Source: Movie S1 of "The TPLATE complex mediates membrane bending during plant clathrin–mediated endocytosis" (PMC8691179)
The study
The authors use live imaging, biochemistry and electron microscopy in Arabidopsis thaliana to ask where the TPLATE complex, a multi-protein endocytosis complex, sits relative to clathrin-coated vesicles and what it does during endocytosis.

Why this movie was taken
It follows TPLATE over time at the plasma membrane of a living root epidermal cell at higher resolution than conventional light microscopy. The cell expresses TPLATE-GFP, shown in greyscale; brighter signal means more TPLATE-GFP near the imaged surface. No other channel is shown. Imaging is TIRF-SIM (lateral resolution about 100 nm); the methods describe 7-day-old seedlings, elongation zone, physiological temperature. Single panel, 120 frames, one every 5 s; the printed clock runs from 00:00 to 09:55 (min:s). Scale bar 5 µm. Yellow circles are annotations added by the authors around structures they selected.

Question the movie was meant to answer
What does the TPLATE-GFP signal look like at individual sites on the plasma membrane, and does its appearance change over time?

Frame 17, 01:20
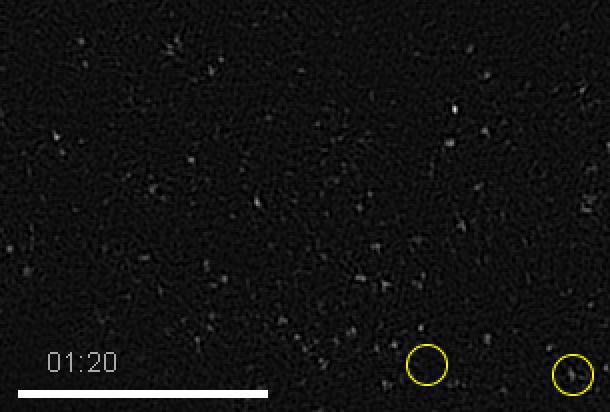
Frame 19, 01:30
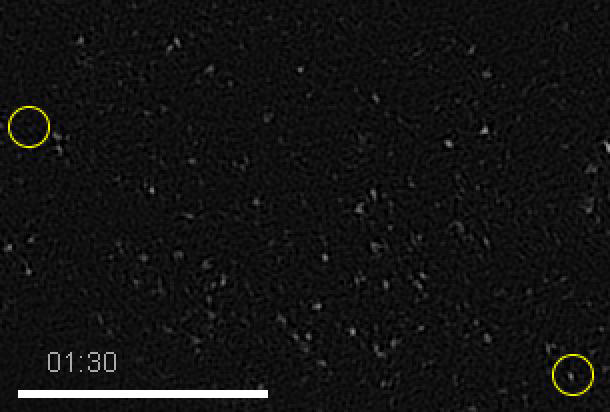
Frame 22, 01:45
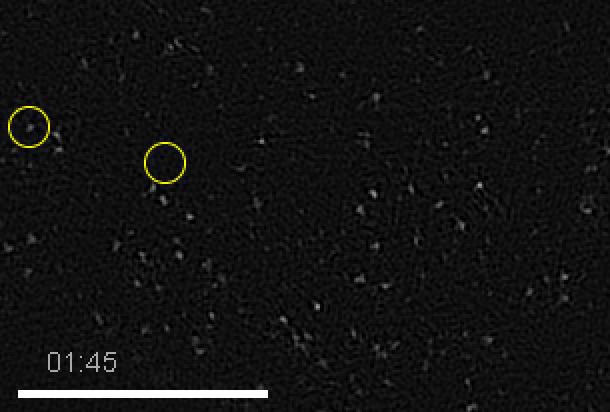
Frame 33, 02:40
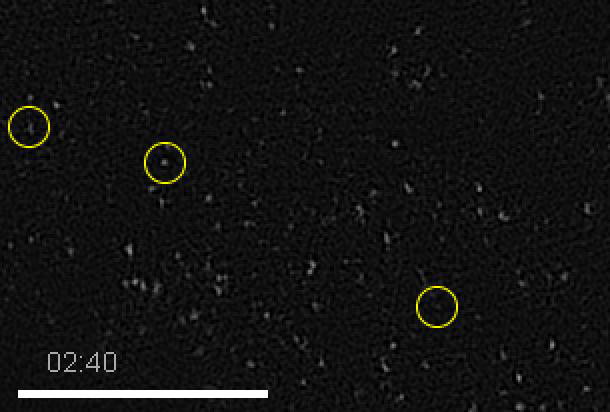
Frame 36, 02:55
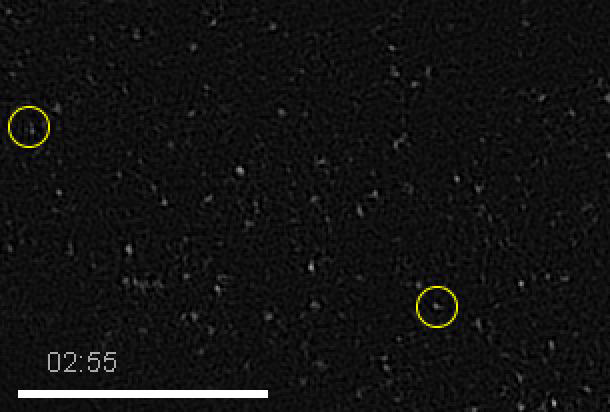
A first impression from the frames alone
TPLATE opens from a spot into a ring or horseshoe, closes to a spot and is then lost. Seen in the full-rate notes: TPLATE is compact at 01:50-01:55, a horseshoe at 02:00, a ring with a dim centre at 02:05, compact by 02:20, a small dot at 02:40 and gone at 02:45, all in one place. Two other circled sites repeat an open-then-compact-then-lost order. Inference: TPLATE sits around the rim of a growing bud, and the ring falls below about 100 nm as the neck narrows, rather than covering the coat like clathrin. This bears directly on where TPLATE acts. The circled sites were chosen by the authors and only about one in ten tracked sites opens clearly, so it may be a visible subset of wider buds.

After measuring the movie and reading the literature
Endocytosis protein opens into a ring, then closes
At one spot in a living root cell, the plant endocytosis protein TPLATE appears as a dot, briefly looks like a ring about 130 nm wide, returns to a dot and vanishes within one 5-second frame; this is real at that spot, but it is exactly the site and the conclusion the authors published, and across the movie the full order was no commoner than chance.

Plant cells internalise membrane through clathrin pits, and the question is where TPLATE sits on a pit. This movie has one channel, so it cannot say where clathrin is or when a vesicle pinches off. The test it does allow went against generality: among 195 unselected sites in this cell, 29 showed the complete spot-ring-spot order, against 24.9 expected if frames are shuffled (p=0.15).

At the site named by the reader the description is right. There is a spot at frames 23-24, a horseshoe at 25, a ring with a dim centre at 26, a compact dot from 29 and nothing at 34. Total signal hardly changes while the centre empties, so signal is redistributed rather than lost, and loss takes one 5 s frame. The ring is about 130 nm wide, and other sites in that frame are not blurred. Closing is not smooth: frame 27 is one-sided and 28 broad again. The two other named sites show arches and bent shapes that end compact. The remaining six circled sites mostly flicker, and four are already present when the movie starts.

What generalises is weaker. In 118 of 161 sites the last two frames are more centre-filled than mid-life at matched brightness, against 50% for random pseudo-ends. This fails in the longest-lived sites, and a compact start is missing in the shortest-lived ones. Radius of gyration shows no significant change. Ring-like frames, about 4%, far exceed point spots on measured background (0.15%), but three times that noise, or random clusters in a 100 nm radius patch, would give as many.

Rim localisation is still the best explanation, mainly because the authors' two-colour images show TPLATE around clathrin in about 17% of colocalised events and never the reverse. Neck narrowing as the cause of closing is untested, and random rearrangement of a few clusters is a serious rival.

None of this is a discovery. Fig. 2C is this same site, with asterisks on the panels matching frames 25 and 26. The text gives the order and the resolution argument, the Discussion the same caveat, and Fig. S6 draws the closing ring. A related patch-to-ring change is known for mammalian FCHO2. Movies S2 and S3 cannot test it. What is left as new is a small average compaction before loss in one cell. Loss-aligned two-colour profiles would settle it.

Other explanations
1. Random arrangements of a few TPLATE clusters in a patch, or small movements between frames. For: most circled sites flicker among spots, arcs and open shapes; three random clusters in a patch of 100 nm radius give rings in 8.3% of draws, more than observed, although 70 nm radius gives only 0.8-1.0%; full order not above chance. Against: compaction before loss in 118 of 161 sites, pseudo-ends 50%; authors' rings surround clathrin. About 35% as the main cause of the time course.
2. Noise or SIM reconstruction. For: ring spans about 3 by 3 presumed native 40 nm pixels; noise three times background reproduces the ring rate (4.2%). Against: constant signal at the main site, no whole-frame degradation, rings in 3D SIM and in three other complex members. Signal-dependent noise could not be measured from this compressed movie. About 18% as the main cause across the movie.
3. Bleaching or focus for the loss. Against: signal steady then gone in one frame while neighbours remain. About 2%.
Selection of circled sites does not make the shapes, but it overstates how often the order is seen.

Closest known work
PMC8691179 (opened; the source) is nearest: same site, order and explanation. What it lacks, as far as I read, is an unselected test of the order; mine did not confirm the full order and gave only average compaction before loss.
PMC9054013 (opened, passages): mammalian FCHO2 patch becomes a ring around AP2/clathrin in live eTIRF-SIM and dissipates before scission; same spot-to-ring logic, but a different protein and organism, clathrin also looks annular, and in the passages read the ring fades rather than closing to a spot.
PMC7615741 (opened, passages): AtEH1/2 condensates; refers to the source's rim model; no TPLATE ring time course in the passages read.
PMC13176895 (opened, passages): 2026 review citing the source for TIRF-SIM localisation and membrane bending.

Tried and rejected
Full spot-ring-spot order in unselected sites: 29 of 195 against 24.9 shuffled, p=0.15. Ring frames by position: not enriched mid-life (sextiles 0.059, 0.026, 0.053, 0.036, 0.047, 0.041), not depleted at ends. Persistence across consecutive frames: 9 against 5.3, p=0.058, not claimed. Strict near-closed rings: 9 frames in 9 of 195 tracks, too few. Radius of gyration at loss p=0.10, at onset p=0.41. Onset compaction absent in 6-12 frame tracks (52%, n=67), loss compaction absent in 21-40 frame tracks (53%, n=15). Ring rate reproduced by triple noise or a 100 nm random patch. An earlier end-versus-middle test used detector-defined ends that favour compact shapes and was replaced; residual bias from choosing tracks with that detector remains possible. The tracker did not return the main site or the 107-118 site among its isolated tracks, so they are judged individually.

